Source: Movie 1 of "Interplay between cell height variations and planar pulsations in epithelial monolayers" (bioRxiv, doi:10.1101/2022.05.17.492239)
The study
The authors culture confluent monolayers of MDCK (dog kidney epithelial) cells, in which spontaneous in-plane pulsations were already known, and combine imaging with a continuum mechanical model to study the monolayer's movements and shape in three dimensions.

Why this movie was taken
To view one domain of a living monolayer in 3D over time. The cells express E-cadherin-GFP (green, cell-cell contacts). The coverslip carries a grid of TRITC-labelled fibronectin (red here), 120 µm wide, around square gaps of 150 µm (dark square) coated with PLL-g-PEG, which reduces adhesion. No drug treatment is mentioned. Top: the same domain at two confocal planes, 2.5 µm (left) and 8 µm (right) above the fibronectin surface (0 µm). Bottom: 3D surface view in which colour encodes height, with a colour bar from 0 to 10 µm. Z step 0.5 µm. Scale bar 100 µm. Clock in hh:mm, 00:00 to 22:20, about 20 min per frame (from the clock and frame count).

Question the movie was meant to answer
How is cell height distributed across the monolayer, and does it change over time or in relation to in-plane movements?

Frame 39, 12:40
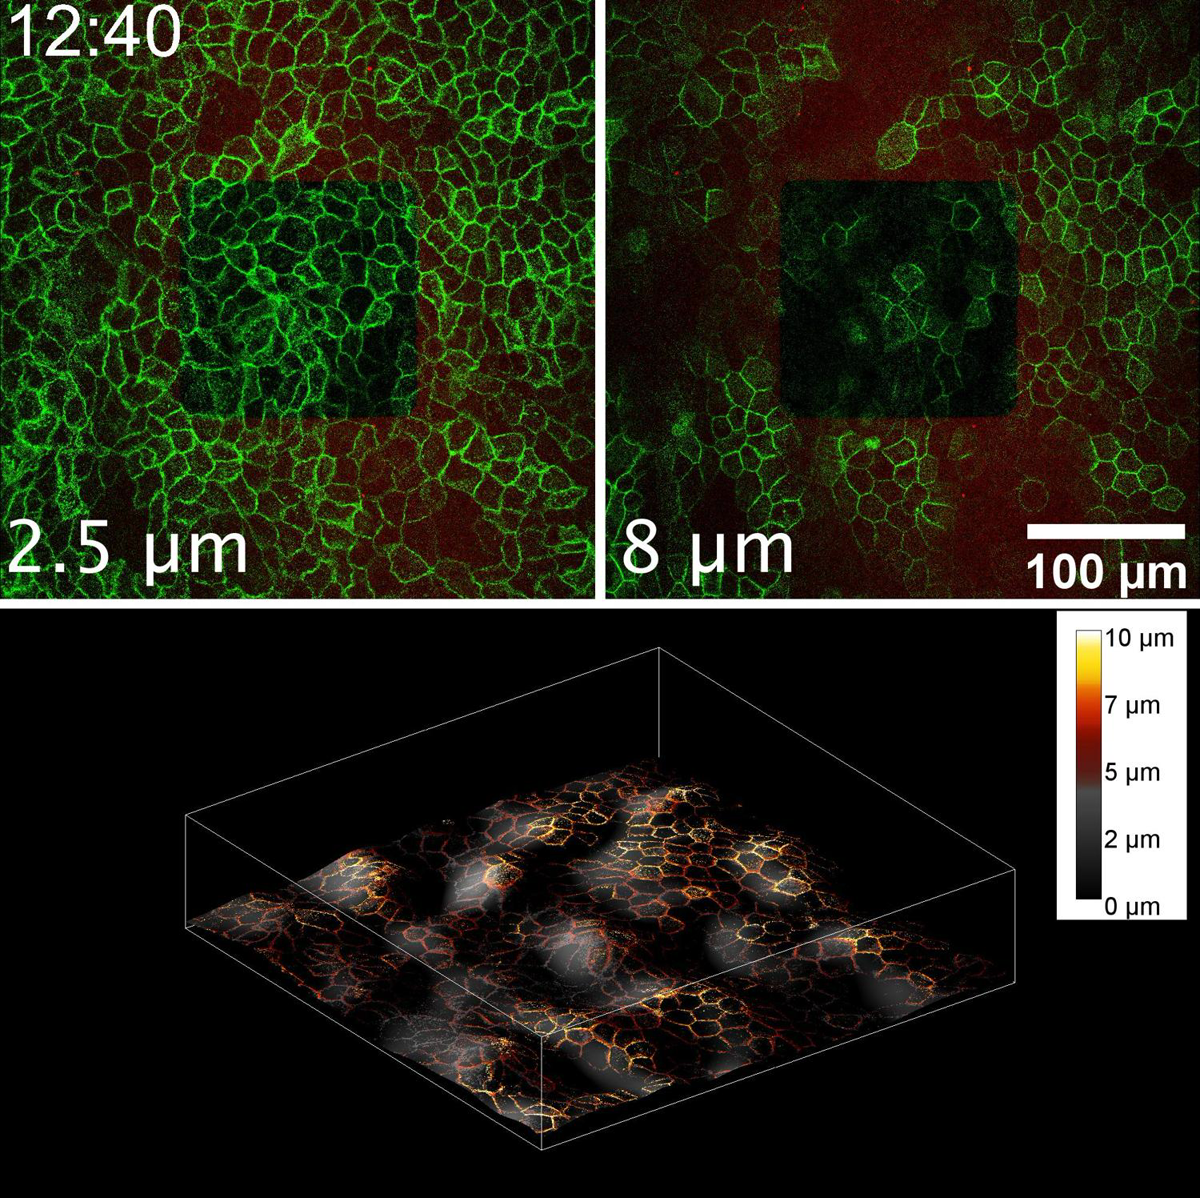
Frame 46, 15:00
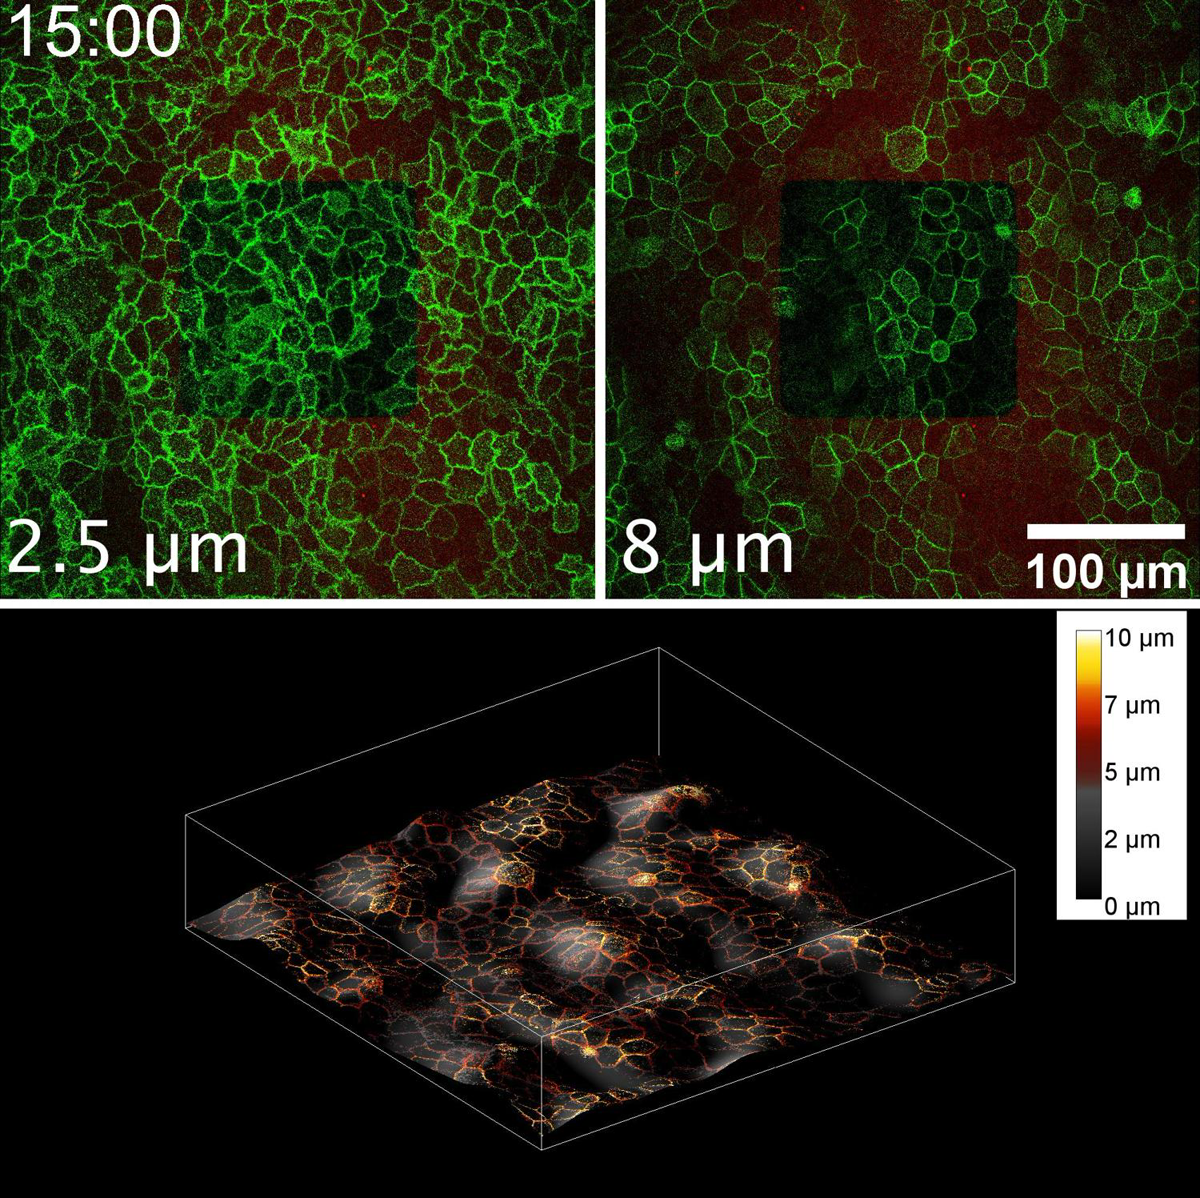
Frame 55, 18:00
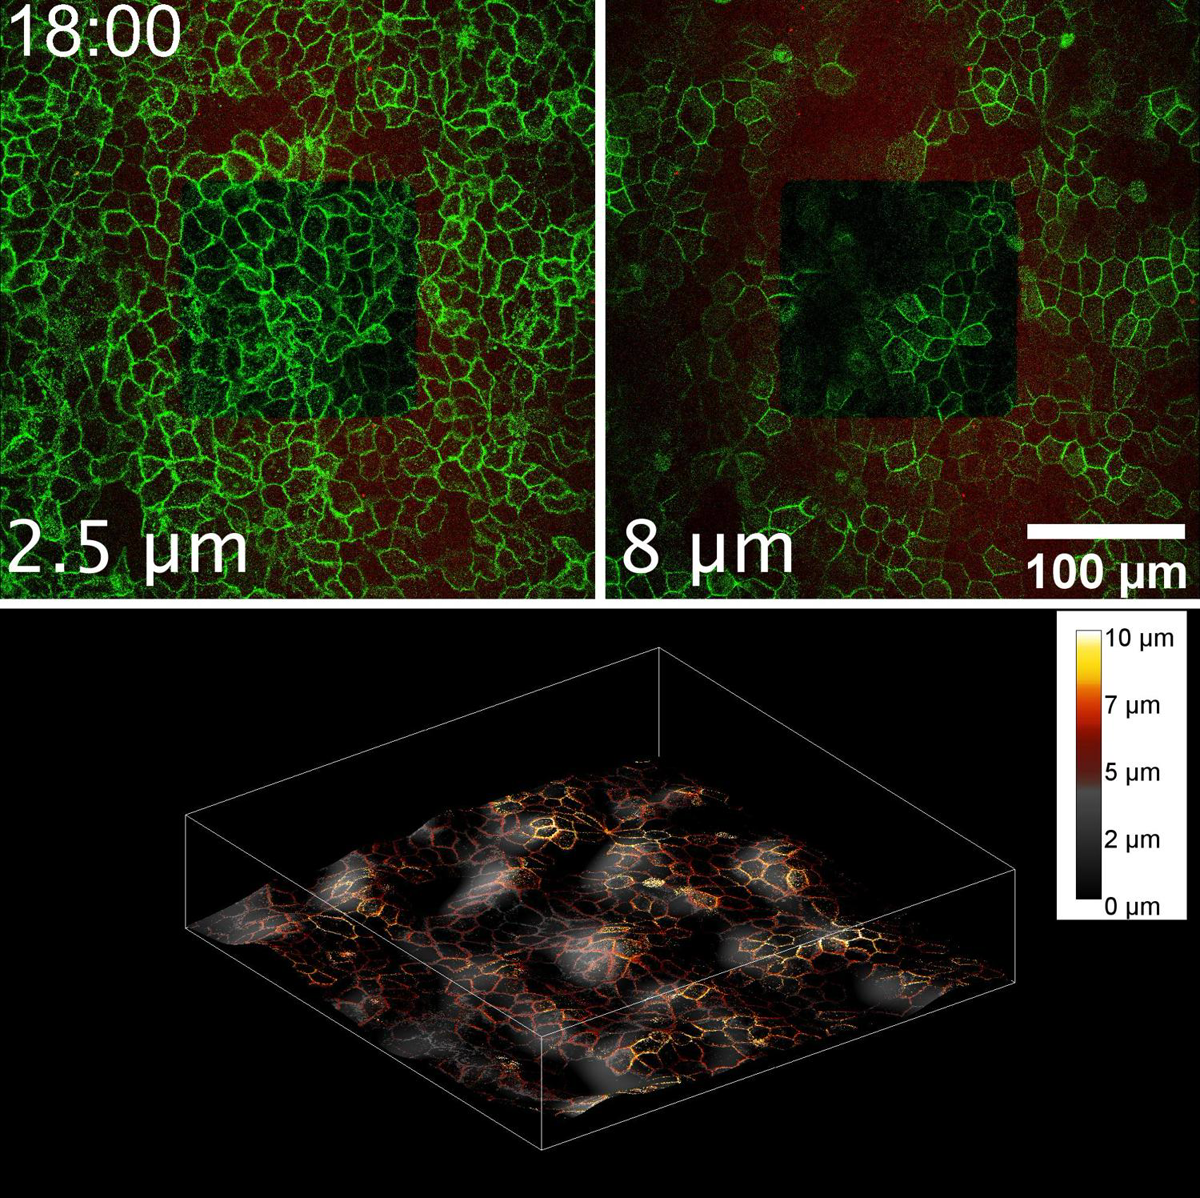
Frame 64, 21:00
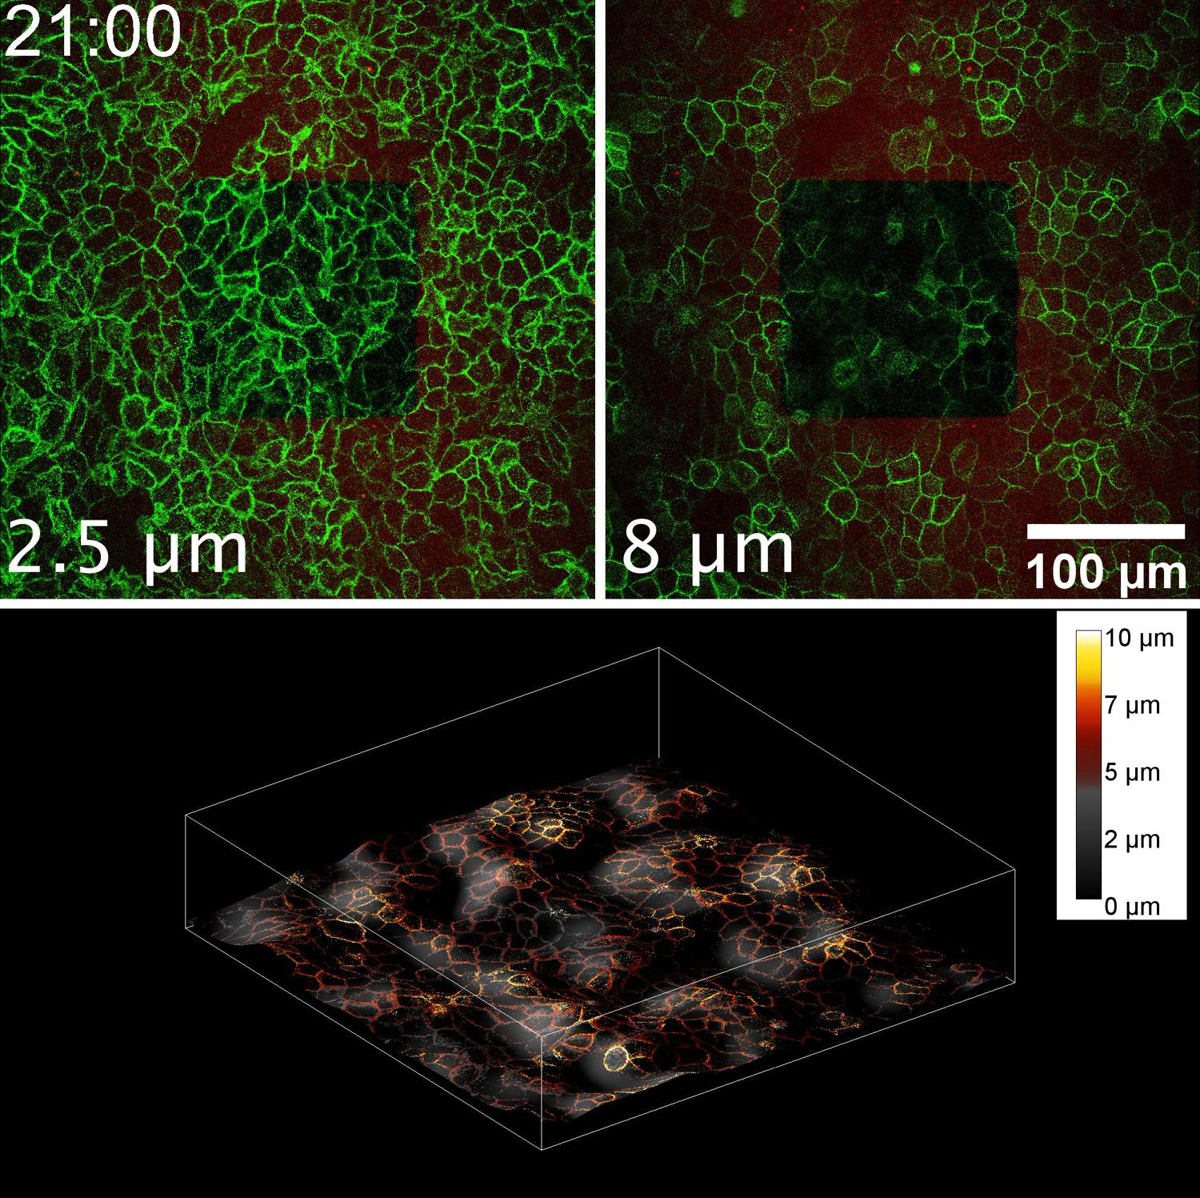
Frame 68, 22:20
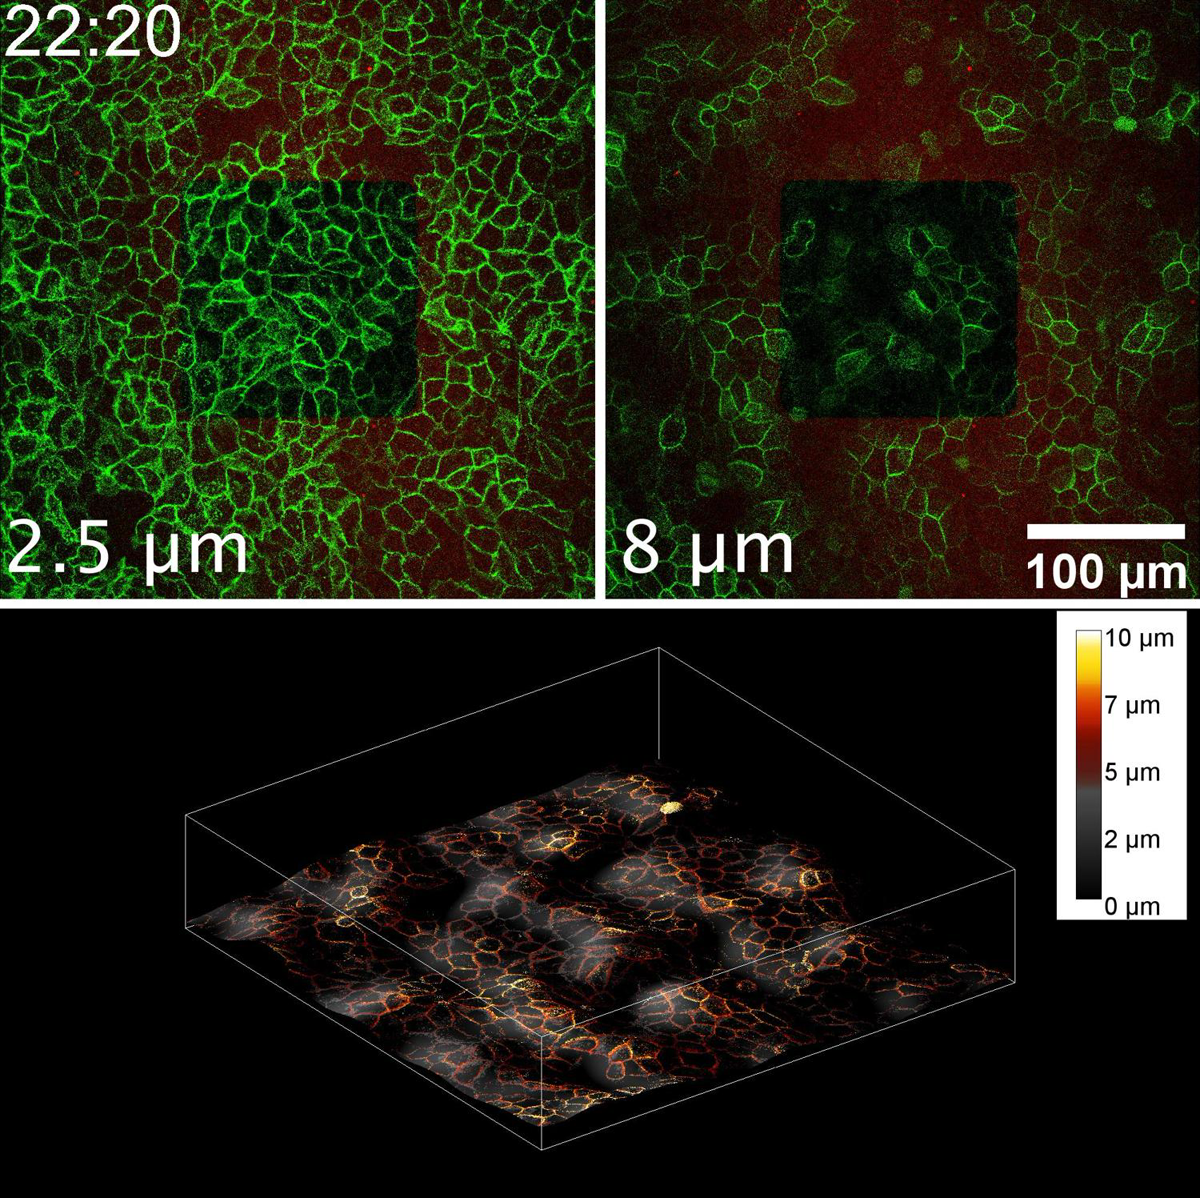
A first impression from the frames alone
Possible lifted sheet or fluid-filled dome on the low-adhesion patch. Seen: over many hours the lower right corner of the square is dark or very faint at 2.5 µm, while contacts, including rosettes, are present there at 8 µm, most clearly around 17:00-19:40. Elsewhere tall cells usually show contacts in both planes. Established: MDCK sheets pump fluid basally and can form domes where adhesion is weak. Inference: here a high contact may mean a raised sheet instead of a taller cell, so E-cadherin height would overestimate thickness on the passivated square. Note 9 mentions lift-off only briefly; the persistence makes it worth testing. Apically concentrated E-cadherin would look similar.

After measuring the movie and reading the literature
Dark patch is dim cells, not a dome
In this one movie, a patch of kidney cells that looks missing near the glass is in fact faint at both heights shown, most simply because those cells carry little fluorescent junction protein rather than because the sheet has lifted off.

What cannot be tested comes first: this is one patch in one movie, with no basal marker, xz view or total E-cadherin stain. The cause of its dimness, and any lift below about 2 µm, stay open.

The first reader saw a dark lower right corner in the low-adhesion square at 2.5 µm, with contacts at 8 µm, and suggested a raised sheet or fluid dome. The dark patch is real: 23 of 23 frames 46-68, about 1140 µm², 0.29 times the rest of the square. It is there from frame 29.

The contrast between planes does not hold. The patch is dimmer than its surroundings at 8 µm too, in 23 of 23 frames (median 0.35). At 2.5 µm its contacts are above the level of a contact-free area in 23 of 23 frames (12.3 against 4.4). A sheet lifted above this plane should show none. In frames 49-52 contacts nearly vanish at 8 µm but persist at 2.5 µm, the reverse of a dome. The conspicuous rosette consists mainly of bright border cells, bright in both planes, around a rounded body, perhaps an extruding cell (inference).

Some measurements go the other way. In 3 of 23 frames contact contrast is equal or slightly higher at 8 µm. In 7 of 23 the 8 µm dimness is not clearly beyond shifted copies of the patch. Compared with the left of the square, its contacts are relatively stronger at 8 µm (0.58 against 0.22), though compared with the surrounding ring they are equal (0.25 against 0.24). Some contribution from taller cells or apical E-cadherin late in the movie is possible.

The simplest account is weak E-cadherin-GFP in these cells. Edges follow cell outlines, and 3 of 3 other lasting dim patches with contacts, all on adhesive fibronectin, are also dim in both planes. Low adhesion is thus not required. The paper's Fig. 2a shows faint intact contacts in the patch at 3 and 6 µm but none resolved at 1 µm; the text does not comment on it.

MDCK domes on non-adhesive circles are well known (PMC10690596), so the idea was reasonable, but the evidence does not make this one.

One practical caution is left. Height is coded from E-cadherin-GFP pixels, and the dim patch is almost black in that map. Weak label would lower apparent height here, not raise it. The effect on the published height change was not measured. A membrane dye in xz would settle both points.

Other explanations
1. Dome or sheet lifted above 2.5 µm: predicts no contacts at 2.5 µm and contacts of ordinary brightness at 8 µm. Contacts are present at 2.5 µm in 23 of 23 frames; 8 µm contrast reaches that of the surroundings in 0 of 23. In frames 49-52 contacts nearly vanish at 8 µm (2.7-4.4, against 2.7-3.6 in a plane above the cells) but stay at 11-14 at 2.5 µm. About 3%.
2. Small lift below about 2 µm under dim cells: not excluded; the dark 1 µm image is compatible, but so is low signal. About 7%.
3. Apically concentrated E-cadherin or taller cells as the main cause: fits the three frames 64-66 and the 0.22x/0.58x comparison, but not the 8 µm dimness in 23 of 23 frames; may add to low signal late in the movie. About 6%.
4. Hole in the sheet: contradicted by contacts across the patch. Two fibronectin areas above the square (23 of 23 frames each) have almost no contact signal in either plane; whether holes or GFP-negative cells is unknown. About 1% for the corner.
5. Shadow, tile seam or bleaching: edges follow cells and neighbours are bright. About 1%.

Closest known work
Nearest opened: PMC10690596 (passages). MDCK fluid domes form on 95 µm non-adhesive circles within fibronectin after about 3 days. Same: cell line and adhesive/non-adhesive layout. Different: those are true domes with stretched cells; here contacts reach 2.5 µm and the cells are dim in both planes. It cites Latorre 2018 (not opened). PMC6398478 (abstract only): MDCK detachment from curved alginate tubes. Three searches found no paper directly on uneven E-cadherin-GFP in MDCK lines; that such lines can be mosaic is general knowledge. Nothing biologically new remains, only a caution about this dataset's height coding.

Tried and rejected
Dome signature search (below 0.5x field median at 2.5 µm, above 1.3x at 8 µm, over 150 µm²), all 68 frames: 12 detections, all in frames 9-32, 0 in the corner, 0 in frames 46-68. They lie outside the square's lower right corner, mostly when the 8 µm signal is very low; not pursued, and no known dome was available as positive control. The 134 outside detections of a check are repeats of a few sites, so I now count sites. Lineage before about frame 27 failed because the automatic blob jumps between groups. Contact contrast referenced to the left of the square was replaced by the surrounding ring, because that region has few contacts at 8 µm; both are reported.

